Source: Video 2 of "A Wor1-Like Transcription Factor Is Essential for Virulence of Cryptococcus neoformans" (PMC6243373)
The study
The authors delete the gene RCV1, which encodes a predicted transcription factor of the fungus-specific Gti1/Pac2 (Wor1-like) family, in the yeast C. neoformans (strain H99), and compare the mutant with the wild type and with a strain in which the gene was put back.

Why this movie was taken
It is one of three time-lapse movies (S1–S3) of dividing cells. No strain name is printed; from the usual order of the strains in the paper this is most likely the rcv1Δ deletion mutant. Cells were seeded at about 1,000 per well in 100 µL of CO2-independent medium, which induces capsule, in a 96-well plate at 37°C. Single panel, bright field, 10X objective, no fluorescent marker. The methods give one picture every 30 min over 48 h; the file seems to hold more distinct frames than this predicts, so exact timing is unsure. No clock or scale bar is seen in the first and last frames.

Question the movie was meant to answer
How do cells of this strain grow and divide over time in this medium at 37°C, and how are mother and daughter cells arranged?

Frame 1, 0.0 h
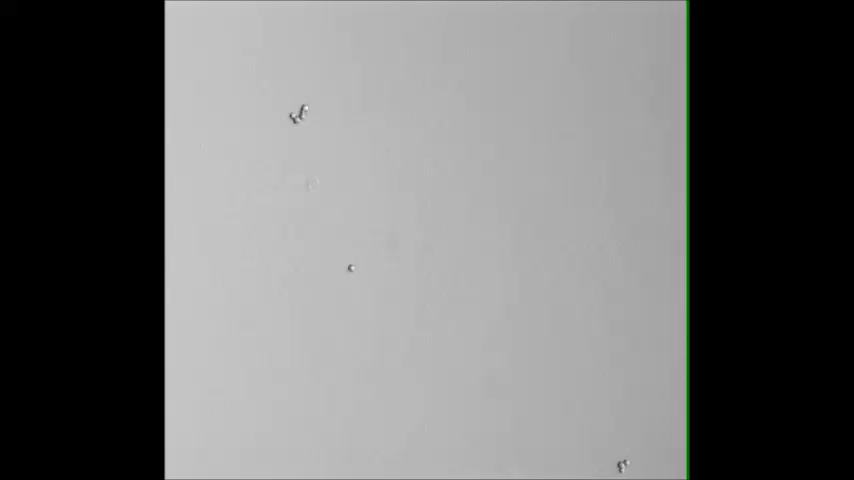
Cryptococcus neoformans grows as a round, budding yeast: a mother cell pushes out a bud, passes a nucleus into it, builds a septum of chitin and glucan across the neck, and then digests part of that wall so the daughter is released. Around the wall it can lay down a capsule, mostly of the polysaccharide glucuronoxylomannan, which this medium at 37°C is meant to induce, along with host-like heat stress. The experiment asks whether cells probably lacking Rcv1, a predicted Wor1-like transcription factor, still complete this cycle on time and let their daughters go. The capsule itself cannot be judged here, because it is nearly transparent in bright field without a counterstain such as India ink.

At the start the population is very sparse, so each founder's descendants should be easy to follow. One cell sits alone with no bud resolvable at this magnification, while about four or five cells form a bent, short chain and about three more make a compact group far from it. These groups could be mothers and daughters that divided before seeding and stayed joined, or cells that simply stuck together; one frame cannot tell these apart. The lone cell is the cleanest test, since any neighbours appearing against it would most likely be its own progeny.

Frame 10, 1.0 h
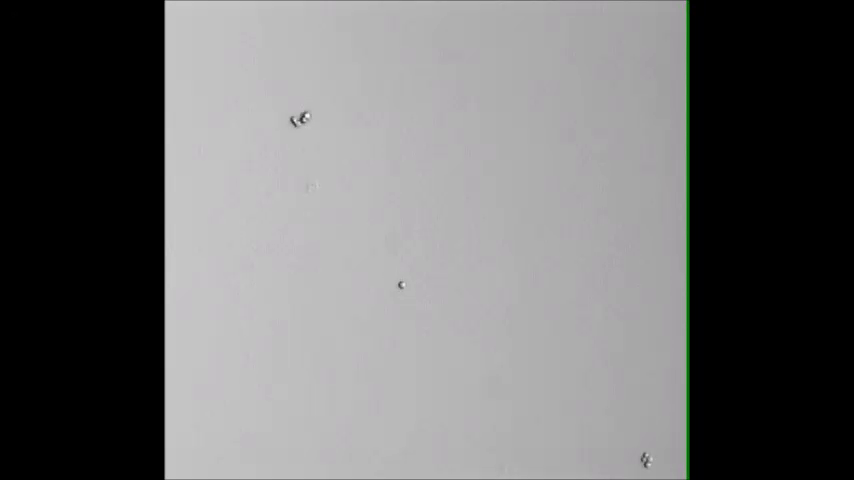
The cells are mostly settling and have not clearly begun to multiply. C. neoformans yeast has no flagella, so the lone cell is being carried passively, probably by convection as the medium warms. It travels five or six cell diameters, nearly all of it in the first 40 minutes, then almost stops, while the chain barely shifts, so this is not a stage movement. The chain is probably already resting on or stuck to the well bottom.

The distant group also drifts and turns, but its cells stay together. That favours a firm link, such as an undigested septum or sticky wall and capsule material, over chance contact. One arm of the chain draws in and becomes more compact without losing cells, as if pivoting at a junction or tipping onto the bottom.

The distant group shows four cells instead of three after only about 20 minutes. The fourth is close to full size, too large for a bud begun in that time, so it was most likely hidden and has turned into view. The lone cell still shows no bud, which is unsurprising this early and says nothing yet about a division defect.

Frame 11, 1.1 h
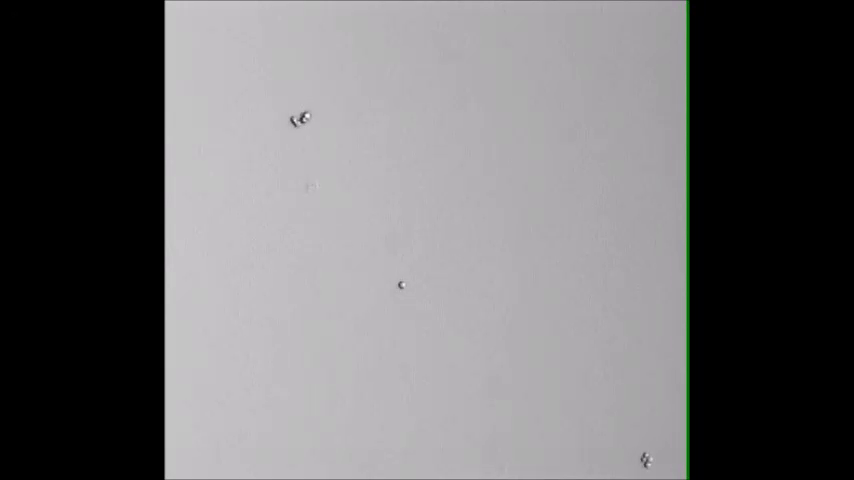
Nothing new about the yeast is recorded here: this frame repeats the picture taken at 1.0 h. The unchanged chain, compact group and lone cell are therefore no evidence that the cells paused or stuck to the well bottom in these few minutes.

What can be said about settling comes from the pictures before it: the lone cell's passive drift had already dropped to a small fraction of a cell diameter by 1.0 h, which fits a cell that has come to rest. If founders stay put, new cells appearing against them can be read more safely as progeny than as drifting neighbours.

The lack of budding still tells us nothing about Rcv1. Even in rich medium at 30°C, synchronised C. neoformans cells need about 75 minutes between buds [PMC5137879], and cells just moved into a poorer, capsule-inducing medium at 37°C can be expected to take longer.

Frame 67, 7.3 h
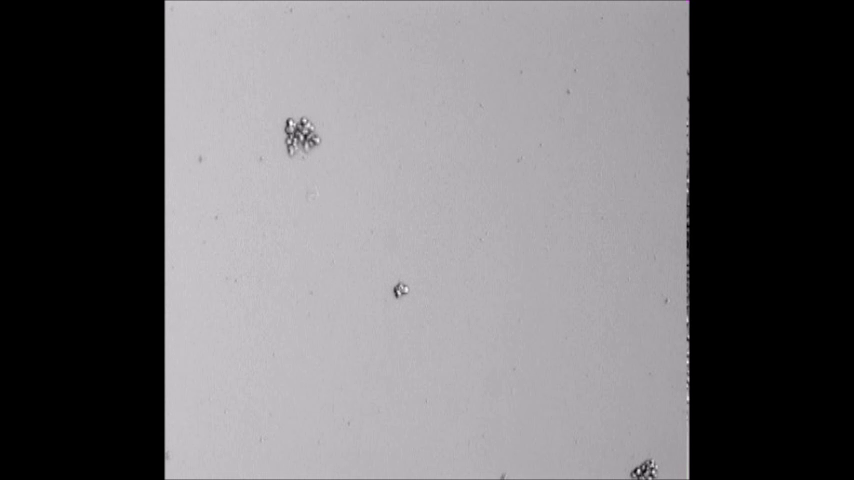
The yeast have left their lag and are dividing steadily, and their progeny stay together. The lone founder remains single through 3.0 h, which suggests it was still growing and adapting to the new medium and 37°C before committing to a bud. Its first bud shows at about 3.3 h, it is a clear pair by 4 h, a further bud appears at about 5 h, and it is a knot of roughly four or five cells now, so the pair has doubled in about three hours by these uncertain times. Since no cell drifted in to join it, this knot is a family.

The chain, which adds cells from about 1.7 h, has grown to roughly fifteen or more. Its buds emerge sideways as well as at the ends, turning the line into a rounded mass; the distant group also enlarges.

No daughter visibly leaves. Incompletely digested septa or sticky capsule could hold them, but at this age the companion movies of the other two strains also show small joined-looking knots. Staying together for the first few divisions is therefore not yet a sign of losing Rcv1.

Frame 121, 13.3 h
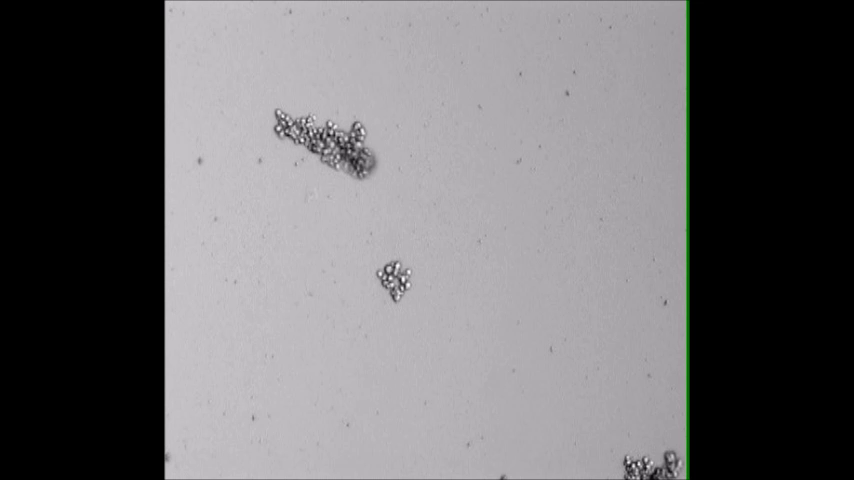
The yeast keep dividing as attached families, and these are now three-dimensional. The lone founder's family goes from four or five cells to about eighteen or twenty, roughly two doublings in six hours, so a doubling time near three hours. The sudden spread after 11.3 h is probably stacked cells tipping into one layer as well as new budding.

In the chain's descendants, part of the mass blurs from about 8–9 h as cells pile up or lift out of focus, while a thin beaded arm stays sharp beside it. By 12.3 h the mass is swinging round, and it then settles into a long, branched cluster with many more cells resolved. Buds crowding one another probably push it over.

No cells visibly scatter during these movements, which favours a physical link. The companion movies support this: the area covered by cells doubles about every 3.5 h here from 4.3 to 13.3 h and every 3.1–3.5 h in the others, yet by now one of those has scattered many free cells and small groups and the other has begun to release a pair. Division looks similar at this stage; separation is starting to differ. Uncut septa and adhesive wall or capsule both remain possible.

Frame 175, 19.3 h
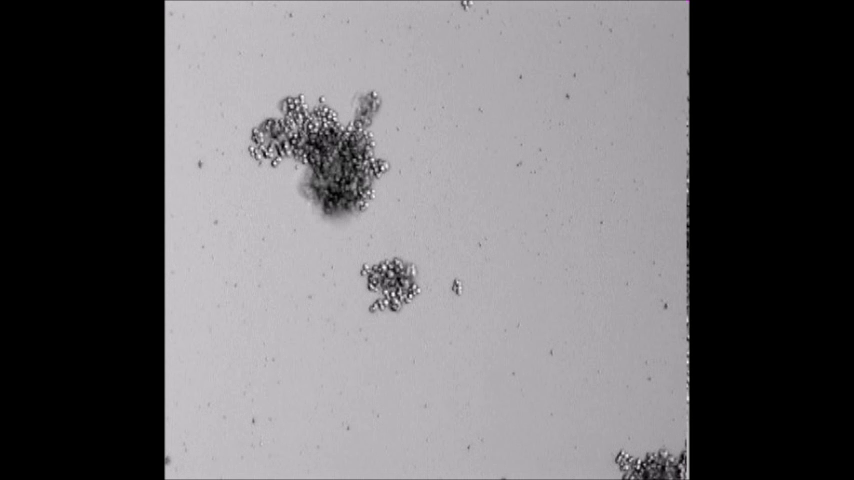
The yeast families keep doubling, and the first packets leave them. The lone founder's family reaches roughly 60 cells, though overlap makes that a minimum. This still fits a doubling time of three to four hours, so nutrients do not yet seem to limit it. Its cells spread into a C-shaped layer by 16.3 h, fill the gap, then stack and push out a new arm. The chain's descendants close an internal gap by about 17 h and become a dense, partly out-of-focus mound with side branches.

At 17.3 h a packet of about three cells stands at the tip of a column on the chain's descendants; by 17.7 h it is free, several cell widths away, and it drifts to the field's edge by 19.3 h. At 18.7 h another small packet juts from the lone family's rim beside its new arm, and by 19.0 h a packet lies free beside the family, where it settles. Nothing approached either family beforehand, so breaking off is the likeliest reading, although the pictures are too far apart to show a link part. "Snowflake" budding yeast, which fail to digest septa, also multiply by severing single cell–cell connections [PMC4309424], but weak adhesion could give way too.

Release is still rare: only a few free groups lie in this field, against about twenty and nearly ninety in the companion movies of the other strains.

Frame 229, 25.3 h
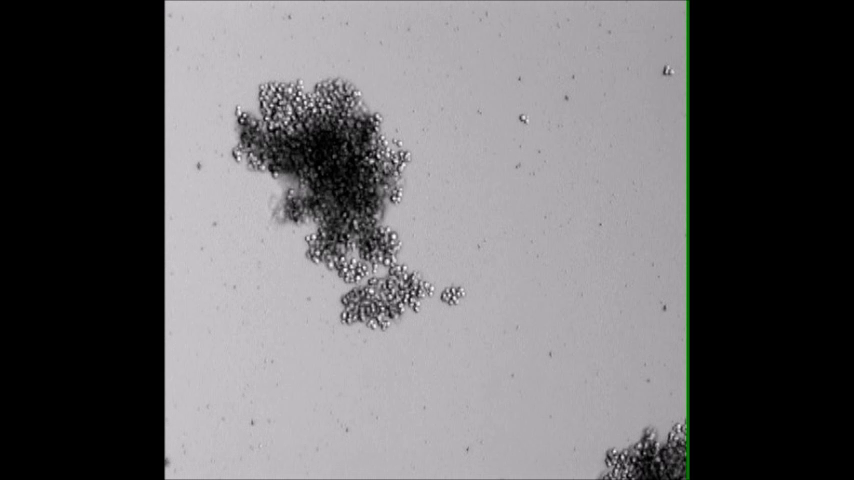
The yeast keep budding faster than they separate, and two families now grow into each other. The chain's descendants push a lobe toward the lone founder's family while that family opens into a loop and sends an arm back. They meet at about 22–23 h, and by 25.3 h their border can no longer be assigned, so the lone family is no longer a clean count of one founder's progeny. The large mass darkens at its core, probably because more stacked cells scatter the light; nothing here indicates death or pigment.

The small satellite is now the better test: it goes from four or five cells to about eleven without leaving its place, roughly a four-hour doubling with daughters retained.

Packets continue to leave. Three or four cells on the lone family's shoulder swing up over it at 20.0–20.3 h, are free by 20.7 h and drift away intact. A single cell beside the mass's side branch from 21.3 h stays about two hours, gains a bud, and is carried off with it by about 24 h, so separation can yield single cells too. Yet the companion movies hold nearly fifty or more small free groups by now, against about ten small objects here. Retention therefore looks like a property of this strain, not of the medium or well. Uncut septa and adhesion still cannot be distinguished.

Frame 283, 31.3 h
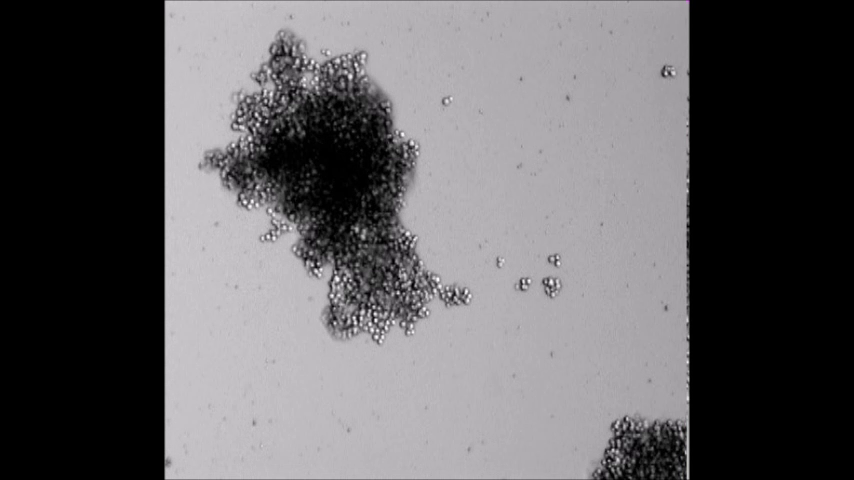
The yeast keep dividing within one fused cluster, and the former border between the two families has filled in completely. The core darkens and widens while lobes push out around the rim, so growth is now largely upward and hidden; outline alone would underestimate it. Buried cells may be running short of oxygen or nutrients, but darkness here cannot show that.

A newly settled cell gives the cleanest test of retention: it lies alone beside the cluster from 27.0 h, shows a bud at about 28.7 h, and is still joined to it at 31.3 h, almost certainly mother and daughter. A second single cell moves off the cluster's shoulder at 30.0–30.3 h and comes to rest as a budded pair by 31.3 h, so single cells do get free. The satellite reaches only about a dozen cells and now touches the mass; slower division, overlap or lost cells could each explain this.

Moving packets show that touching is not the same as staying joined. Three cells rest against the satellite at 27.3 h and have moved on by 27.7 h; another small packet touches it for over an hour before leaving. A larger packet, first seen against the cluster's rim at 28.3 h, drifts past and breaks into two groups by 30.0 h. Ready parting after contact, while daughters stay attached, weakens simple stickiness and favours a link left by budding, probably an uncut septum.

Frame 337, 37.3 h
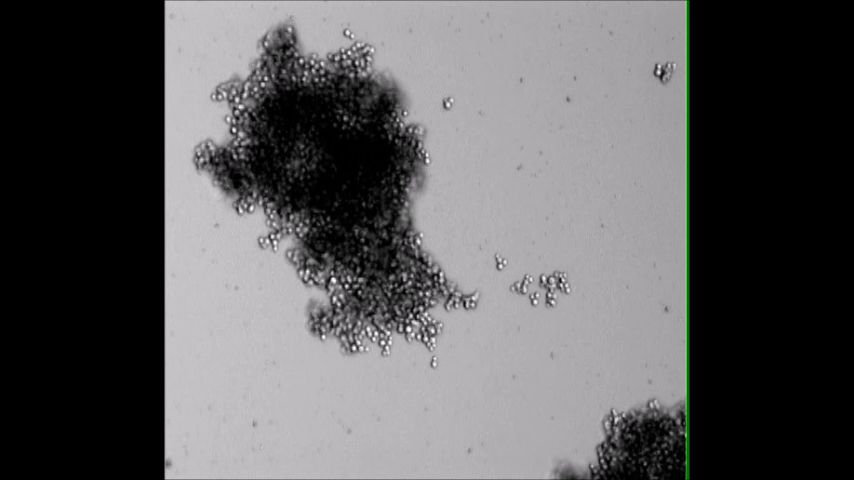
The yeast keep budding, but the small families are growing more slowly. The pair that left the cluster's shoulder has only two or three cells after six hours, and the family nearer the detached groups goes from two or three to about four; the larger detached groups roughly double. Judged by area, doubling now takes about seven hours or more, against three to four earlier. Since cells outside the pile slow too, crowding alone is not enough; shared nutrient depletion or prolonged heat stress is possible.

Within the first hour the cluster's core rearranges: part of it thins as a neighbouring region darkens, then the pattern holds while the mass thickens. Stacked cells probably slumped sideways, which supports reading darkness as depth rather than death.

The satellite family, which had come to touch the cluster, parts from it by a clear gap at 33.3 h and is back in contact by 34.3 h, so their junction is loose. One three-cell group leaves its place by 32.3 h, so some packets are not anchored. A single cell lies just off the cluster's lower rim at 33.7 h, probably shed from it, settles slightly farther out by 34.3 h and is a joined pair by 37.3 h: even freed cells still retain their daughters.

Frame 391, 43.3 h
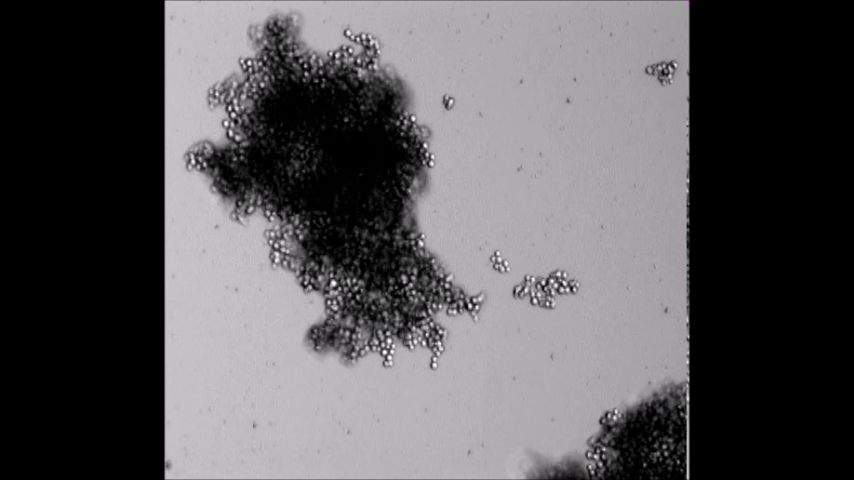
The yeast are still budding, but slowly and unevenly. The family off the cluster's shoulder remains at about three or four cells for another six hours, while the family nearer the detached groups goes from about four to seven and the most distant detached group from roughly seven or eight to ten or eleven. The slowdown is therefore not a general arrest. The slowest family could be stressed, old or damaged, or buds could be hidden beneath it, since its area still creeps up.

Within the first hour the cluster's lower lobe swings outward and darkens, then holds, probably tipping as crowded cells push it. A small side branch folds against the mass after about 41 h, apparently pivoting as a unit, so its links tolerate bending without scattering cells.

The two larger detached groups close their gap into one patch. They are probably kin, since both came from the single packet that split at 30 h, so this is siblings growing back into contact rather than unrelated families merging. The pair below the cluster becomes the tip of a chain as the rim grows out to it. New buds probably bridge these gaps. Contact alone does not show adhesion, and uncut septa remain equally possible.

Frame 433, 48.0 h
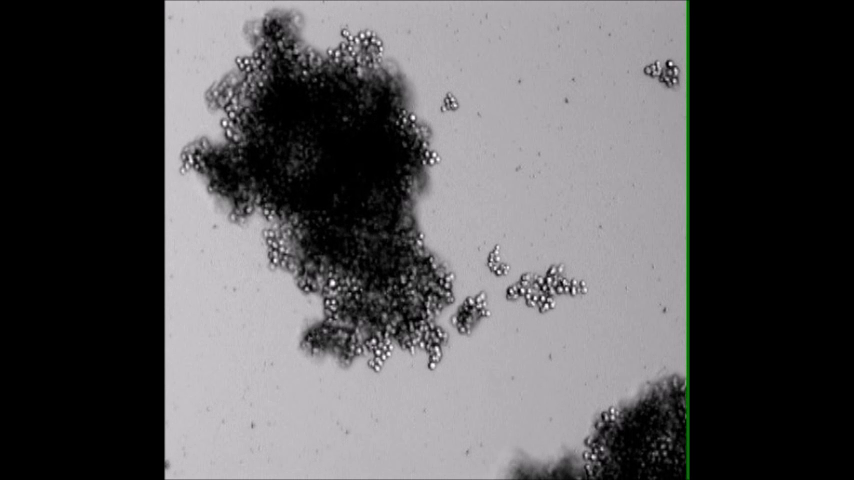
A branch-like group of 20 or so cells parts from the cluster, and its history shows that it is largely the old satellite family, not a piece of the cluster breaking off. That family settled beside the cluster at about 19 h, kept its place, came to touch the mass at about 31 h and parted briefly at 33.3 h. Its narrow junction now thins from 45.7 h and is open by 46.7 h; the group turns and settles only about a cell width away, intact. So roughly eleven hours of renewed contact did not weld the two together, while the family's own cells held. That argues for links made at budding, probably uncut septa, over general stickiness, although a few cluster cells may have gone with it and the cause of the parting is a guess. Crowding by new buds is likely.

The family off the cluster's shoulder is not arrested: it shows five or six cells after about 46 h. Its neighbour grows into a curved chain of about nine or ten, and the detached patch extends at both ends. Budding therefore continues slowly at 48 h with most daughters retained, whereas the companion movies end with broad sheets of individually spaced cells around their dense centres. If this is the mutant, that fits Rcv1 promoting mother–daughter separation; wall staining or gentle sonication would test septa against adhesion.

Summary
*C. neoformans* grows by budding: a mother builds a septum across the bud neck, then partly digests it to free the daughter. Here budding continues for 48 h, but most daughters stay with their mothers, so families become clusters. The lone founder first buds at about 3.3 h, probably after adapting to the medium and 37°C. It is a pair by 4 h, four or five cells at 7.3 h, about 20 at 13.3 h and at least 60 at 19.3 h, doubling roughly every three to four hours. The starting chain becomes a branched, stacked mass and meets this family at 22–23 h; the two then grow as one cluster with a dark, deep core. From 17.3 h small packets, and occasionally single cells, leave the families, and those that settle found new attached families. Small families then grow more slowly, doubling in about seven hours or more late on. Between 45.7 and 46.7 h a satellite family of 20 or so cells, in contact with the cluster since about 31 h except for a brief parting at 33.3 h, comes away intact.

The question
This strain divides at 37°C after a lag, and its progeny mostly remain together as chains, branched groups and then three-dimensional clusters (7.3, 19.3, 37.3 and 48.0 h). The companion movies of the other two strains make this meaningful. From 4.3 to 13.3 h, cell-covered area doubles about every 3.5 h here and every 3.1–3.5 h there, so early growth is similar. Separation differs: at 25.3 h this field holds about ten small free objects, the others nearly fifty or more, and by 48 h those are broad sheets of spaced cells. If this is the *rcv1*Δ strain, as the movie order suggests, the result fits a role for Rcv1 in mother–daughter separation. The strains are not labelled, there is one field each, and the link itself is not seen. Timing is also unsure: the file holds 145 distinct pictures, which fit 48 h only at 20-minute spacing; at 30 minutes all times and doubling times would be half as long again.

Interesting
1. Contact does not bind cells the way budding does. Packets touch the satellite and leave (27.3–30.0 h), and the satellite leaves the cluster after roughly eleven hours of renewed contact, while daughters stay joined. This favours uncut septa over simple stickiness, with moderate confidence. In *C. neoformans*, a plant extract that inhibits chitinase gives incomplete mother–daughter separation [PMC7483551], and losing the transcription factor Ace2, which drives septum-degrading enzymes in baker's yeast, gives snowflake clusters [PMC4309424]. Calofluor white staining of septa, chitinase treatment and gentle sonication would test this.

2. Families shed small multicellular packets (17.3–17.7, 18.7–19.0 and 20.0–20.7 h), and one drifting packet splits in two by 30.0 h. Clusters may spread this way, as snowflake yeast do by severing single connections. Packets leaving is clear; which link parted is not seen. Faster imaging at higher magnification would show it.

3. Small isolated families slow late and unevenly: one that starts as a pair at 31.3 h shows only five or six cells at 48 h. Nutrient depletion, heat stress or cell age could explain this. The slowing is fairly sure, the cause is not. Replacing the medium, comparing 30°C and staining bud scars would test these.

